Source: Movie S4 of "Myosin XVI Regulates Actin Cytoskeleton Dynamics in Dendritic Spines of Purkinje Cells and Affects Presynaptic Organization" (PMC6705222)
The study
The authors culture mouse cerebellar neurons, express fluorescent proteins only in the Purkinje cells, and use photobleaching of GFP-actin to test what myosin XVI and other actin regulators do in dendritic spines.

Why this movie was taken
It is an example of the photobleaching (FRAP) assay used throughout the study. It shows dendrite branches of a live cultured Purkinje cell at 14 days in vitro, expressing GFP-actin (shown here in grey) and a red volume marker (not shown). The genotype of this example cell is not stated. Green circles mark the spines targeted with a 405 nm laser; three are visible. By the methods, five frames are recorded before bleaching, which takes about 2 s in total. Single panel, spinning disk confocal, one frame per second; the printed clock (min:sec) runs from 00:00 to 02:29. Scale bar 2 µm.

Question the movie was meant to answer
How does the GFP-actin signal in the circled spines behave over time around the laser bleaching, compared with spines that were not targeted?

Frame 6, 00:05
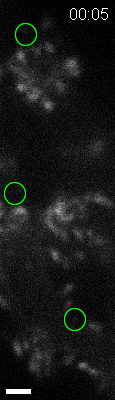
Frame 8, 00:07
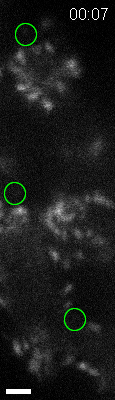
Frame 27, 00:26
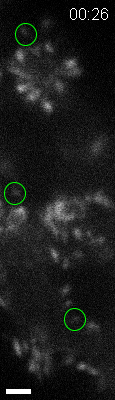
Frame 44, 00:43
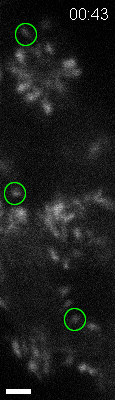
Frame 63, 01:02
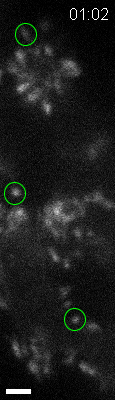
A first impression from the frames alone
The middle spine seems to recover as a straight ramp that stops abruptly, not as a decelerating exponential. The notes' values for the middle head are about 10% of lost signal at 10-12 s after bleaching, 20% at 21 s, 40% at 38 s and 60% at 57 s, then only 62% at 76 s and 64% at 95 s. That is roughly 1% per second for a minute, followed by a sharp bend. Random first-order subunit exchange should be fastest at the start and slow continuously. A ramp with a corner is what a treadmilling network of fairly uniform filament length would give: bright subunits add at one end at a constant rate until the last dark subunit leaves. The upper and lower heads bend earlier and more gradually, so the shape may differ between spines. Alternatives are an early delay from a bleached monomer supply in the shaft, or a focus change that favours the middle head near one minute. The values are coarse and come from a single spine.

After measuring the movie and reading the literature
One spine's refill looks ramp-like, cause unproven
After laser bleaching, the actin signal in one of three targeted nerve-cell spines came back at a nearly steady rate for about 55 seconds and then slowed, but a single fluctuating spine cannot show whether this reflects how actin filaments are replaced.

Three tests that would decide this could not be run: the volume marker is absent from the movie, no other opened movie shows bleaching, and no drug data exist at single-spine level.

What is seen. Of three bleached spines, the middle one recovers at close to 1% of its lost signal per second until about 55 s and then slows. A bent line or smooth sigmoid fits far better than one exponential, in every aperture and correction tried and with correlated noise allowed for. The fast start that an exponential requires is missing: the rate rises slightly between the first 15 s and 25-45 s in all four measurement versions. Other parts of the report fail. The rise is not quite straight, the corner may be anywhere from sharp to 20 s wide, and the flatness of the plateau depends on the aperture. The lower spine bends similarly at 53 s, but only when tracked. The upper spine decelerates normally.

What it could mean. Unbleached spots in the same movie fluctuate individually, with a spread of 17% by 45 s. An exponential recovery seen through such fluctuation looks as ramp-like as the middle spine in 6-11 of 37 trials, against 24 of 37 for a true ramp. The missing fast start is harder to imitate. Simple brightness scaling, as focus would give, does so in 0-1 of 37 trials; adding the same fluctuations as changes in the amount of bright actin does so in 4-8 of 37. Dividing by the nearest branch spot removes both the ramp preference and the acceleration. That spot is a weak reference, however: most other untargeted spots strengthen the ramp preference, and a fixed region on the same branch shows no rise. I had also considered a shared pause in all three spines, but it disappears in fixed circles and is not used.

My judgement, which is inference, is ordinary turnover distorted by a spine-specific change in actin amount, position or focus (about 0.55). Ordered filament replacement and a delayed local actin supply each remain possible at about 0.15, and bleach-induced actin gain at about 0.12.

In print. The source paper shows this movie only as stills and fits one exponential to the mean of many spines; those means decelerate from the start, and Table 1 adds nothing on shape. PMC4122166 already reports that single-spine curves fluctuate too much for such modelling. What is left is one oddly shaped recovery in one Purkinje spine, which supports no claim about spines in general.

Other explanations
1. Ordered filament replacement (treadmilling with uniform filament length): about 0.15. For: near-constant rate for 55 s, then a bend; missing early deceleration rarely produced by drift. Against: 1 of 3 spines robustly; slight acceleration not predicted by a ramp; smooth sigmoid fits better; corner sharpness unresolved; recovery continues after 75 s; pooled population curves decelerate from the start.
2. Delayed recovery from a bleached local actin supply: about 0.15. For: sigmoid shape; pre/post ratio 1.22-1.41 just outside the circles (18-29% loss, partly haze from the spine itself). Against: the branch lost only about 8% (fixed region) to 19% (tracked punctum) and the fixed region does not refill; the upper spine had the largest surrounding loss and no sigmoid.
3. Net actin gain or enlargement set off by bleaching: about 0.12, separate from spontaneous fluctuation. For: additive gain fits better than scaling drift; enlargement after bleaching is documented (PMC4122166). Against: fitted head width does not grow; no volume marker.
4. Display, saturation or frame artefact: about 0.03. Recovery frames are unsaturated and not duplicated; the upper spine decelerates under the same display.

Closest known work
Nearest: PMC4122166 (opened). Same: single-spine GFP-actin FRAP curves are noisy (mean absolute residual 5.5%; tau 17 +/- 10 s), blamed on intensity fluctuation and enlargement; averaging fits an exponential better; fitting a stochastic treadmilling model to measured data is called not feasible. Differs: hippocampal spines; no minute-long ramp or sigmoid described in the parts read. Left as new: one Purkinje spine with such a shape.
PMC4736993 (opened, passages): individual spines fitted by exponentials, tau 1.1-46.8 s; no ramp in passages read.
PMC9536589 (opened, passages): piecewise-linear spatial profiles of moving filaments, not whole-head time courses.
PMC7148320 (opened, passages): treadmilling actin in vitro, exponential recovery, supply-limited when slow.
PMC2821400 (opened, passages): nothing relevant returned.
PMC2771285 (not opened; abstract only): single-molecule actin motion in spines.

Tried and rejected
Delayed exponential, ramp plus flat plateau, logistic, bleached-supply and double-exponential fits: supply and delay improve the middle spine but smooth sigmoids beat them; double exponential adds nothing. Whole-field correction does not remove the shape. No stage jump at 57 s; drift only 1-2 px. Positive control: an injected true ramp gives a median gain of 117 against 21 for an exponential. The shared pause-and-rebound argument was dropped because it fails in fixed circles. A purely multiplicative focus drift was rejected as sufficient for the middle spine. First drift script failed, redone in a check.

